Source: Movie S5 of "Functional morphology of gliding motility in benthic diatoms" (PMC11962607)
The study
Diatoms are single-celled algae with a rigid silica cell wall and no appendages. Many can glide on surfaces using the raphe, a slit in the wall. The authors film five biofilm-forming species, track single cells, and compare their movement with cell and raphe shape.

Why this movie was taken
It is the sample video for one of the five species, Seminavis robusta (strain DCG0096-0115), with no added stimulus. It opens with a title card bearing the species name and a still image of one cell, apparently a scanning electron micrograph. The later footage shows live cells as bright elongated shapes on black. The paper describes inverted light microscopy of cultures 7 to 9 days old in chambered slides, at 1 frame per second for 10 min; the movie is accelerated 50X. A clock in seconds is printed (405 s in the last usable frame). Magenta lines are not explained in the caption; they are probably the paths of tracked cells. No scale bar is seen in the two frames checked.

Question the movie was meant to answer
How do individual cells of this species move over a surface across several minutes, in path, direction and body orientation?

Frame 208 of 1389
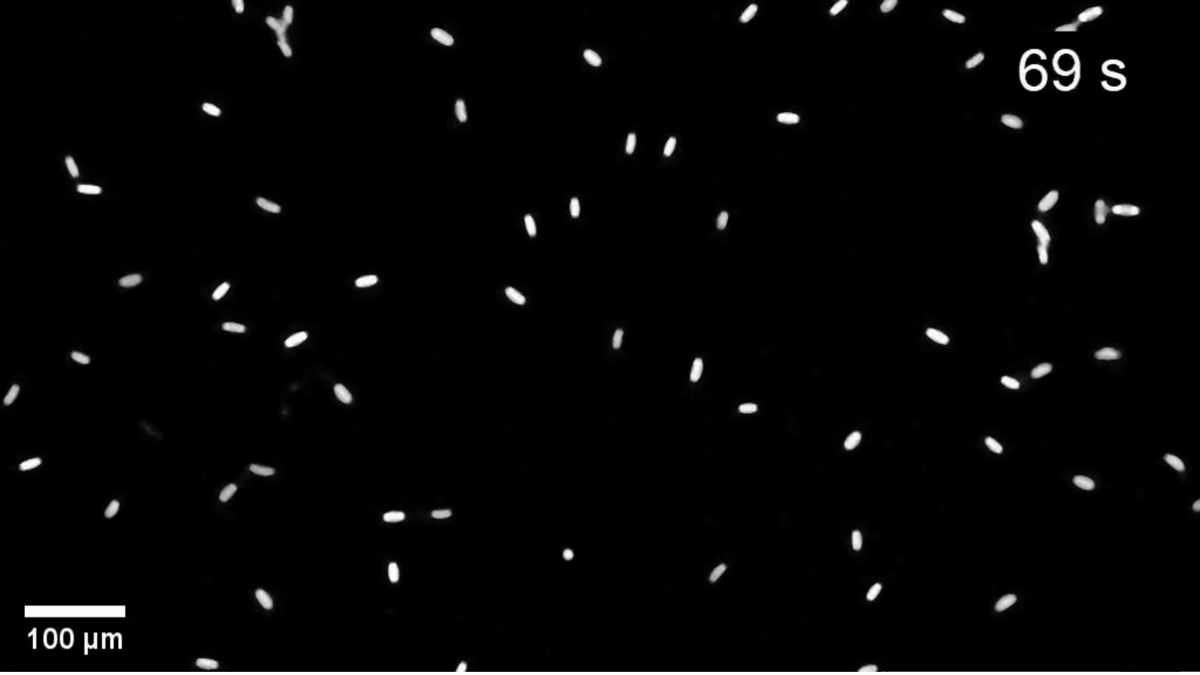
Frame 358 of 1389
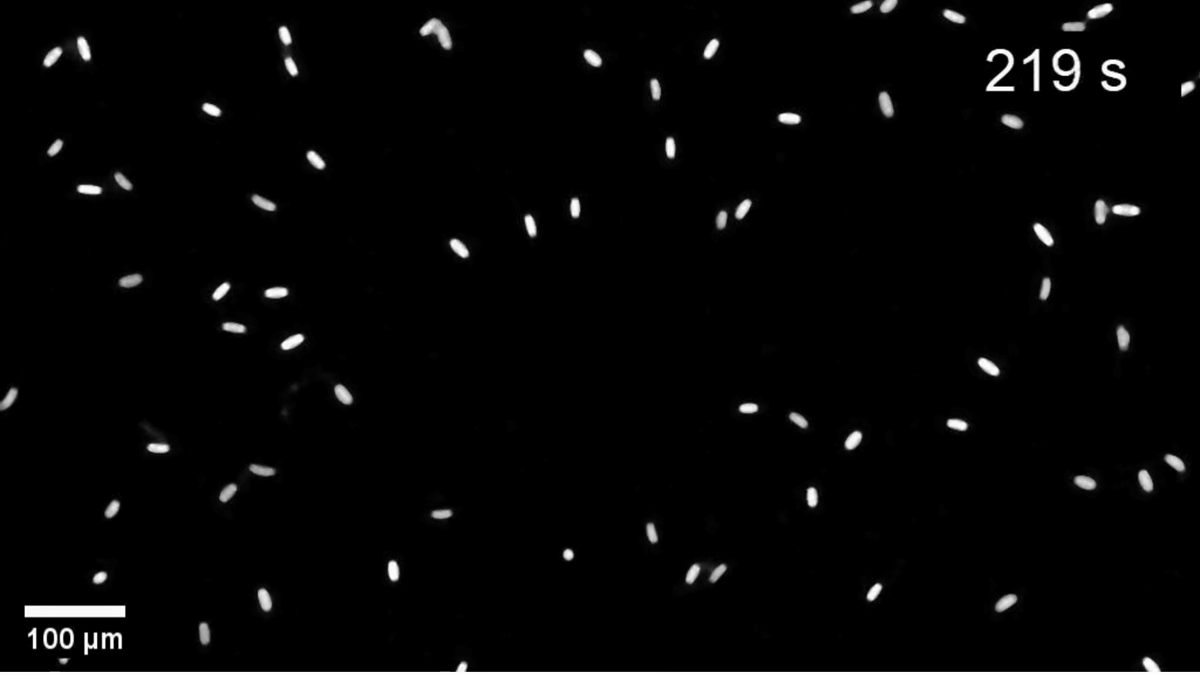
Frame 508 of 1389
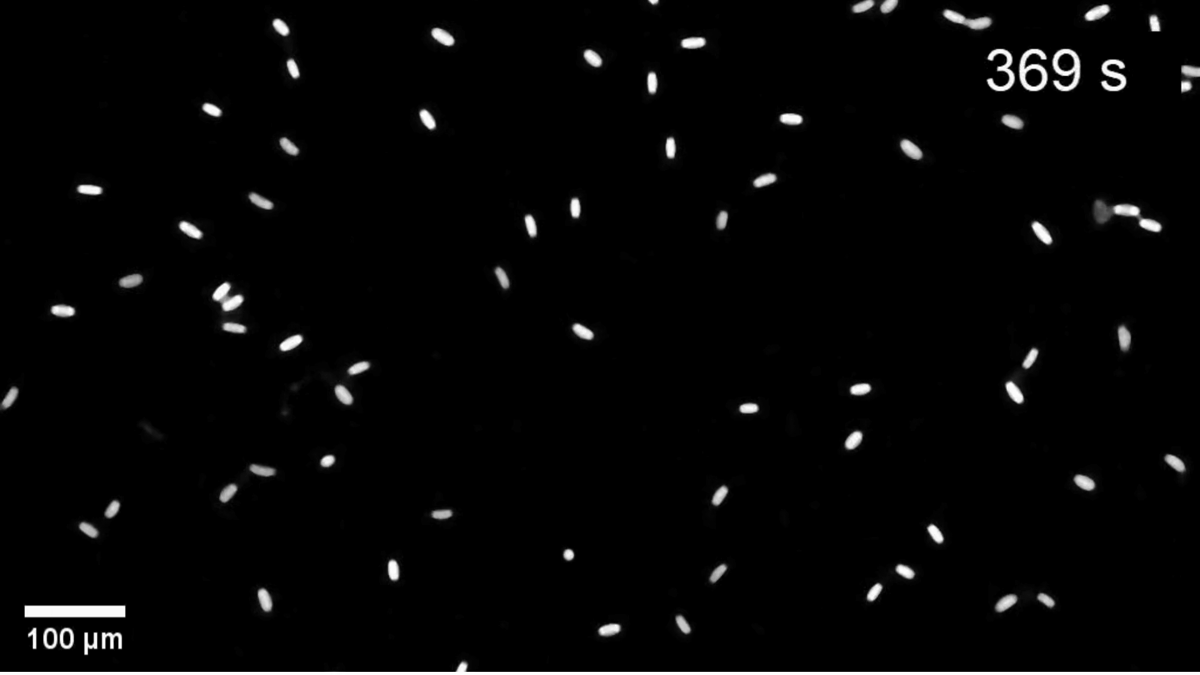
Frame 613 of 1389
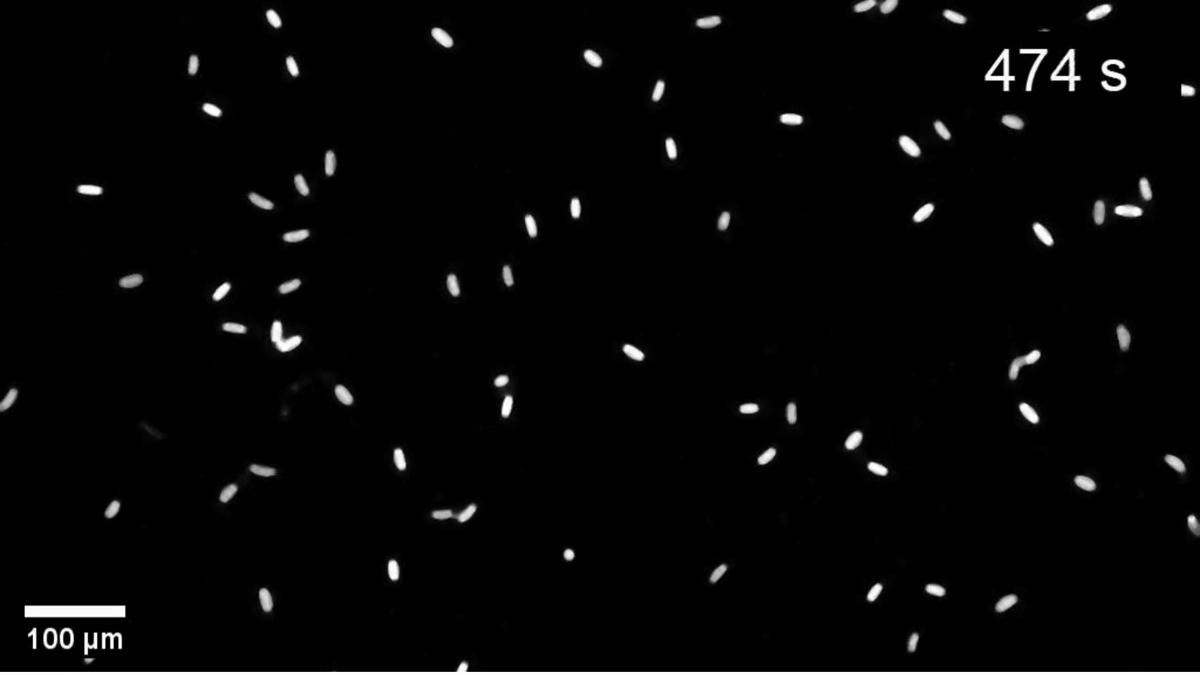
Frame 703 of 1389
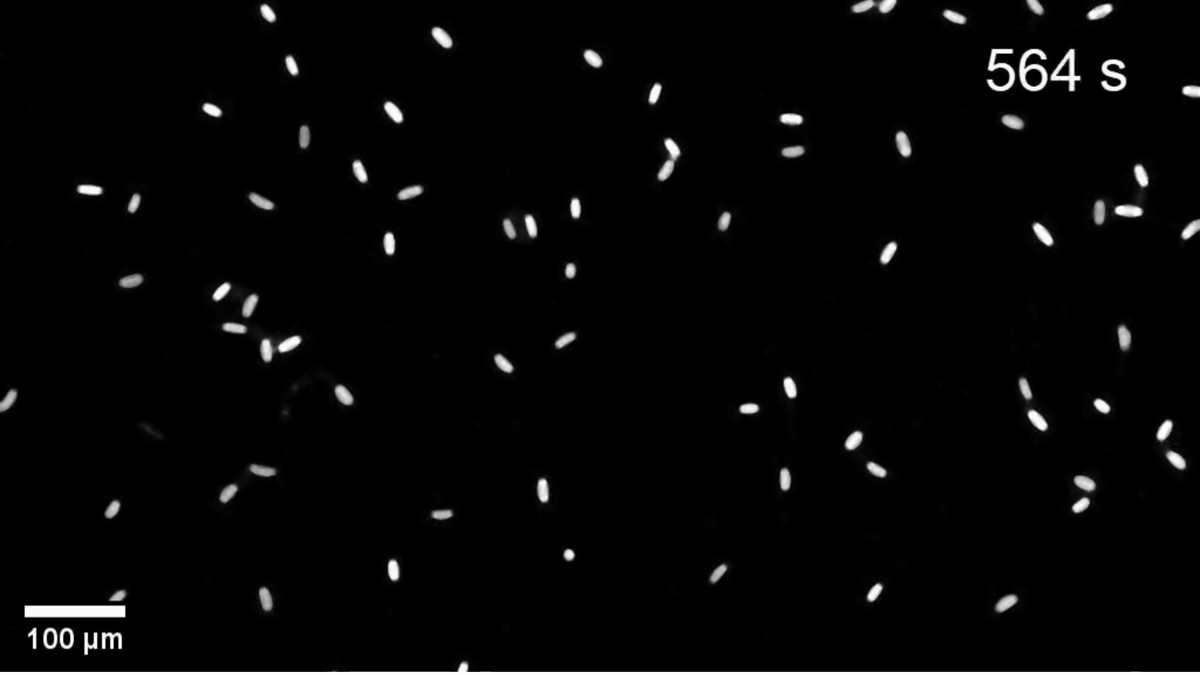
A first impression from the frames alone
A cell that looks idle slowly rotates in place for minutes. Seen: this cell's midpoint stays almost fixed from 33 s to about 543 s, but its axis moves from leaning slightly right (33-66 s), through upright (about 168-204 s), to leaning left (477-543 s). This is roughly 30-40 degrees in several minutes, far slower than the roughly 25 degrees per 3 s rocking. The two upright residents below keep their tilt, so stage or image rotation cannot explain it. Inference: some residents may be under weak, unbalanced raphe traction around a held contact, not inactive. This would divide the 'idle' class into truly static and slowly torqued cells.

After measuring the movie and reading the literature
A parked diatom slowly swivels on its spot
One apparently idle diatom really turns by about 37 degrees over nine minutes around a nearly fixed point, as do five of about 33 parked neighbours and itself to lesser degrees, and the amount is no more than heat alone could give, though the cause was not tested.

The cause could not be tested: the movies have no dead or inhibited cells and only one flat field of this species. What follows separates what is seen from what is inferred.

Seen. The cell named by the first reader stays put and turns. Its axis moves by 37 degrees between 33 s and about 555 s while its centre wanders by about half a micrometre. Of 21 static cells in the same frames, 20 change by 1.1 degrees or less, so the image did not turn. The cell was followed without a jump until a contact at 564 s.

Of about 33 residents in this field, 6 turn, 21 are locked and 6 are in between. Gliders that park often fall between the two groups, in 8 of 14 parked segments. So the idle class is mixed, as the reader suggested, but it looks like a range and not two kinds.

The target's turn looks steady only when sampled sparsely. At 3 s it reverses often and spreads almost in proportion to time (exponent 1.14). The same holds for one more of the six; three are sub-linear and one is super-linear.

Inferred. A body of the target's size in water should turn thermally at 2.0 to 3.6e-4 rad2/s; it turns at 1.6e-4. All six stay at or below their own limit, and none has a significant drift. Raphe traction is therefore not required. It is not excluded: the target's steps are weakly correlated, the super-linear cell behaves as a small drive would make it, and the drift test has low power.

A fixed centre with a free angle suggests one loose hold. For the target the fitted pivot is near mid-cell; the fit is informative in only two of six cells and implausible in two. At 564-575 s a passing cell swings the target by about 60 degrees by eye with its centre held, but pushing of stationary diatoms is already published.

Other species' movies give candidates in 4 of 4, unchecked by eye, and the size scaling expected for thermal motion was not borne out cleanly: Halamphora is far below its limit and one Pleurosigma above it.

The source paper models stopped cells with random rotational noise but leaves out cells travelling under 15 body lengths. Fig. 1, Figs 6-7 and some supplement pages were not opened. The nearest result is one-contact pivoting in gliding Craspedostauros.

Verdict: a correct observation, most likely ordinary thermal swivelling of a loosely held cell (about 65%), with weak traction the main rival (about 20%). Killed or inhibited cells would decide.

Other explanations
Weak unbalanced raphe traction (first reader): about 20%. For: one-way trend of the target, step correlations, super-linear cell 1, known one-contact pivoting. Against: drift not significant in any of 6, opposite signs, amplitude within the thermal limit in 6 of 6. Not excluded without inhibitors.

Local flow or passing cells: about 10%. For: the first fall (66-105 s, about 12 deg) overlaps a neighbour leaving from 40 px; the 564 s contact turns the cell. Against: turning continues for minutes with neighbours over 50 px away; rotors differ in sign.

Image rotation, drift or fit noise: under 2%; 20 of 21 static cells change by 1.1 deg or less.

Identity swap before 564 s: under 2%; continuous at 3 s steps. After contact, identity is by eye.

Roll or tilt mimicking a turn: under 3%; length 20-22 px and width 9.6-10.1 px nearly constant.

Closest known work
Nearest: PMC13056149 (opened, passages). Gliding Craspedostauros on one raphe branch pivots about a short contact, and position is noisier with one contact than two, which the authors link to random perturbations. Same idea; differs as the cells are gliding. Left as new: only an angle record of a parked S. robusta cell, with its size set against the thermal limit.

PMC11962607 (source, opened): Gaussian rotational noise in stopped motile cells; non-motile residents left out, no thermal comparison.

PMC5491521 (opened, passages): confined Brownian motion of bacteria tethered to glass; same physics, different organism, position rather than angle.

PMC10547550 (opened, passages): moving diatoms push and rotate stationary ones; already covers the 564 s contact swing.

PMC11420354 (opened, passages): actomyosin gliding; no match in the passages returned.

Six searches, titles and abstracts only, showed no paper evidently measuring rotation of parked diatoms.

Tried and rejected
Two clean attachment classes: withdrawn, because 8 of 14 parked-glider segments fall in the gap and 6 of 33 residents are intermediate. Image rotation, duplicated frames, identity swap, contact as sole cause, shared flow: rejected as above. Brightness and size do not separate turning from static cells (mean intensity 145-184 against 128-191). Size test across species: not decisive and partly contrary. Nitzschia fastest (up to 1.8e-3, limit near 1.3e-2), Halamphora about 100 times below its limit (1.7e-5 against 2.0e-3), one Pleurosigma above it (2.7e-5 against 1.7e-5). The robust estimator of a check gives other values (cell 1 exponent 1.5 and D 3.7e-5; target 1.2 and 1.8e-4; cell 11 D 2.0e-5), which strengthens the case that cell 1 is not purely diffusive.

